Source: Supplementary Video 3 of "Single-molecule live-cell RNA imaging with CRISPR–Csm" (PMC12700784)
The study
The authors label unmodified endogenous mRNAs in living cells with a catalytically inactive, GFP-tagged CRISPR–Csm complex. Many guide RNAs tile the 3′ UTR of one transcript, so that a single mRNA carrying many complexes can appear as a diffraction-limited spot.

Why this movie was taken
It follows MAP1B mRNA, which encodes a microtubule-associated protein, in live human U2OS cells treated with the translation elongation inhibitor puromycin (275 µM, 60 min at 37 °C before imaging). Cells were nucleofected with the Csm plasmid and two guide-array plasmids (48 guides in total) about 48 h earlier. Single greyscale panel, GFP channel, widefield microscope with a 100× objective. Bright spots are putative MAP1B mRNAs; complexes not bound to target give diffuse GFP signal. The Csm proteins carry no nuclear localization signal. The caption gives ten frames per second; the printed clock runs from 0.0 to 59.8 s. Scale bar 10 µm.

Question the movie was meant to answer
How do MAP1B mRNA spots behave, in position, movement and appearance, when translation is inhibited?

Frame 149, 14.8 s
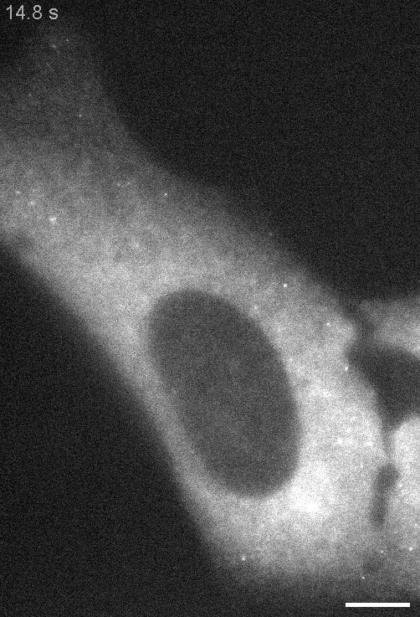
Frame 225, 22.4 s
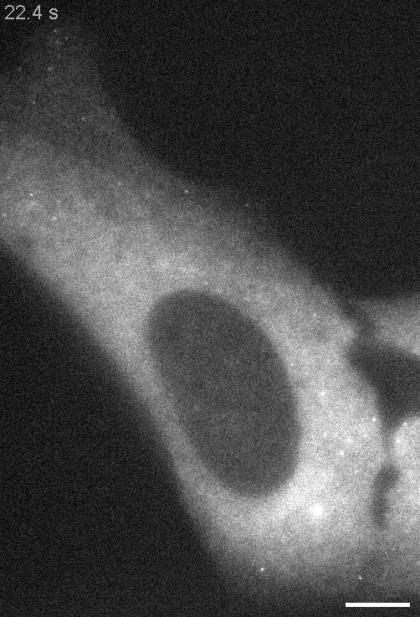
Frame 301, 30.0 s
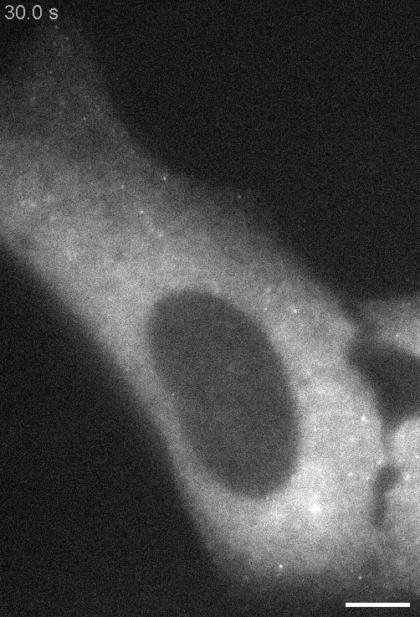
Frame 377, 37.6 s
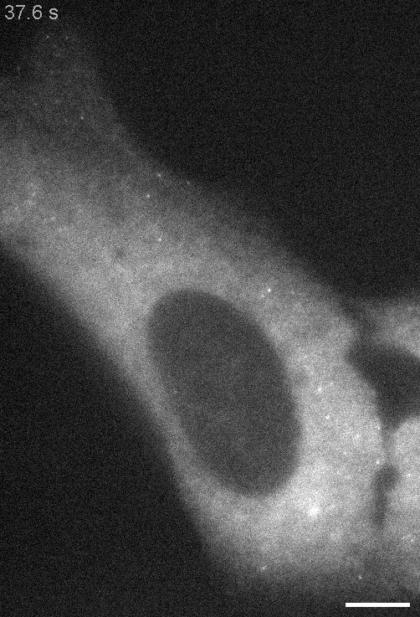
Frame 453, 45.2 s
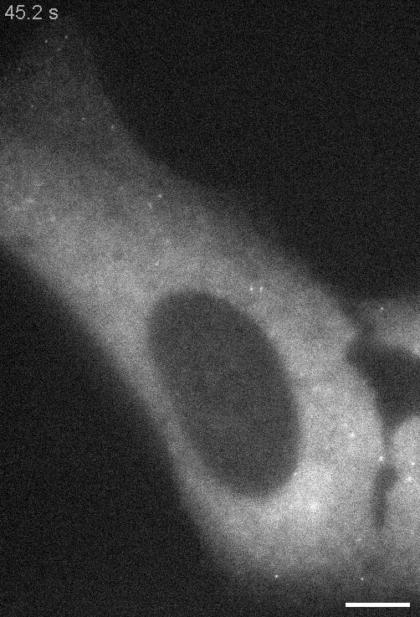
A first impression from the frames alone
One MAP1B mRNP travels about 45 µm into a protrusion under puromycin, with pauses and a full reversal. Seen in frames: the mRNP leaves its site at 11.7 s, runs and pauses along the cell edge, retraces about 4 µm from 28 s, turns again at about 32 s, and continues at 1-2 µm/s into the thin extension by 55 s. The slower particle it passes does not move with it. Inference: speed, straightness, following the curved edge and two-way movement suggest microtubule motors. If elongation is blocked, neither an elongating nascent chain nor normal polysomes would be needed. Established knowledge from the notes: KIF1C carries other mRNAs to protrusions at about 2.6 µm/s in mouse fibroblasts. Unexplained: which motor acts, why it reverses, and whether the mRNP is carried directly or rides on an organelle.

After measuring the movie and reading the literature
One labelled mRNA rides 54 µm despite puromycin
In one cell treated with a drug that stops protein synthesis, one labelled particle, probably an mRNA, travels about 54 µm from beside the nucleus along the curved cell edge to the tip of a protrusion, pausing and once backing up about 5 µm along the same line; the source paper already reports such transport and partly plots this particle.

Missing first: whether microtubules, which motor, and whether translation was blocked in this cell are untested, and cannot be tested from these files. The finding is 1 particle in 1 puromycin-treated cell; 0 of 3 other movies show a run of this length, and 1 of 3, untreated, shows a directed run with reversal.

The observation itself is correct and slightly understated. A diffraction-limited spot wanders in a confined region near the nucleus, departs at about 11.3 s, follows the curved cell edge and parks at the protrusion tip at 55.4 s. Followed at every 0.1 s, its route is 53.8 µm (48.1 µm straight). All frames are distinct, contrary to the note. Because the detector returned about 2,700 candidates per frame, continuity rests on spot brightness and the unbroken kymograph line rather than on the 598 of 600 linked frames.

It moves outward at 1.3-1.4 µm/s with a 2 s pause, reverses for 3 s over about 5 µm, waits 1.3 s, then moves outward at 1.9-2.0 µm/s for almost 40 µm, slowing to 1.5 at the end. The passes over the reversed stretch coincide within about 0.1 µm. The slower, wandering spot it passes stays at least 1.57 µm away.

The interpretation is partly supported. Microtubule motors best fit the speed, persistence, pausing and same-line reversal, but this is inference; myosin transport and an organelle carrier remain open. That the spot is MAP1B mRNA rests on fixed-cell colocalisation, with only a still, partly saturated control image for specificity. KIF1C is not indicated over kinesin-1, which the authors cite. Brightness gives no copy number.

The source paper holds most of this. It states that puromycin does not change directional transport and describes pauses and backward movement in untreated cells. Fig. 4b draws this path, and kymograph 1 of Fig. 4c appears to show its final 3 µm. Beyond it, KIF1C carries a Net1 reporter an average 22 µm at 2.6 µm/s, and reversals are expected of kinesin-dynein cargo (summaries only). What remains is the full length and one reversal under the drug.

Evidence against a wider claim: movie 4, also with puromycin, shows no comparable run, though the census that says so failed its positive control on the long track. A change of motor at the reversal is unlikely to be shown by one event, since the particle had reached 2 µm/s before it. I score this as a clear, well-measured instance of a known behaviour.

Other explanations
1) Two particles linked by mistake: about 2%. Unbroken kymograph line, nearest measured approach 1.57 µm; against this, frames 442 and 555 have a bright neighbour within 8 px.
2) Stage drift, cell movement or flow: about 1%. Neighbouring and tip spots do not share the motion; drift was not measured numerically.
3) Diffusion: under 1% for the run; before departure the spot is mobile but confined (MSD 0.96 µm² at 1 s, 2.15 at 2 s, 2.18 at 4 s).
4) Actin/myosin transport along the edge: about 5-10%. Untested; the edge-hugging path permits it, but a fast run of this length with a same-line reversal suits microtubule motors better (established knowledge).
5) Riding on an organelle: about 35%, untested; a form of motor transport.
6) GFP-Csm aggregate or pre-crRNA cargo instead of MAP1B mRNA: about 10-15%. The only control seen is a still image with a saturated nucleus, a weak test with no moving control.
7) Several mRNAs in one spot: open; brightness does not decide.

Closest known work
NEAREST: PMC12700784 (the source; opened): same particle partly plotted, same conclusion that transport is not coupled to translation; reversal described only without drug. What is left as new: the full length (53.8 µm), and one reversal under puromycin, measured in 1 particle.
PMC11275710 (its preprint; opened): same statements.
PMC8594469 (KIF1C, RNA 2021; opened): single Net1-3'UTR reporter mRNAs co-move with KIF1C to protrusions, average 22 µm at 2.6 µm/s in NIH/3T3 cells; long directed tracks absent after nocodazole; two-way KIF1C/dynein/Hook3 motility discussed. Differs in reporter, cell and mRNA; no puromycin in the passages returned.
PMC6639073 (eLife 2019; opened): short directed movements of translating reporter RNAs; puromycin used as translation control; fast transport not analysed.
PMC10662051, PMC11996680 (search summaries only): kinesin/dynein cargo reverses without regulators; KIF1C activates dynein. These make a reversal expected.

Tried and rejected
Duplicate frames: rejected. Swap with the overtaken particle: rejected. Loss of one of two mRNAs at departure: not supported; the fall tracks local background and partly recovers near 18 s. Different tracks forward and back: not supported on average (0.05 µm or less), though one stretch reaches 0.13 µm. Pauses at bends: suggestive only; the bend at 50.1 µm may be jitter during the pause. Run census: main 21 runs against 2 shuffled (maximum 2.4 µm), movie 2 11 against 3 (2.1), movie 4 9 against 3 (1.9); it broke the long track into pieces and counted confined wandering, so no rate, length comparison or negative is drawn from it. Guided links in movie 2 merge crossing spots, so only local runs are used. Checks ended without output and the movie-2 part of a check stopped on an error; those analyses were redone, except the numerical drift test in a check, which was not repeated.

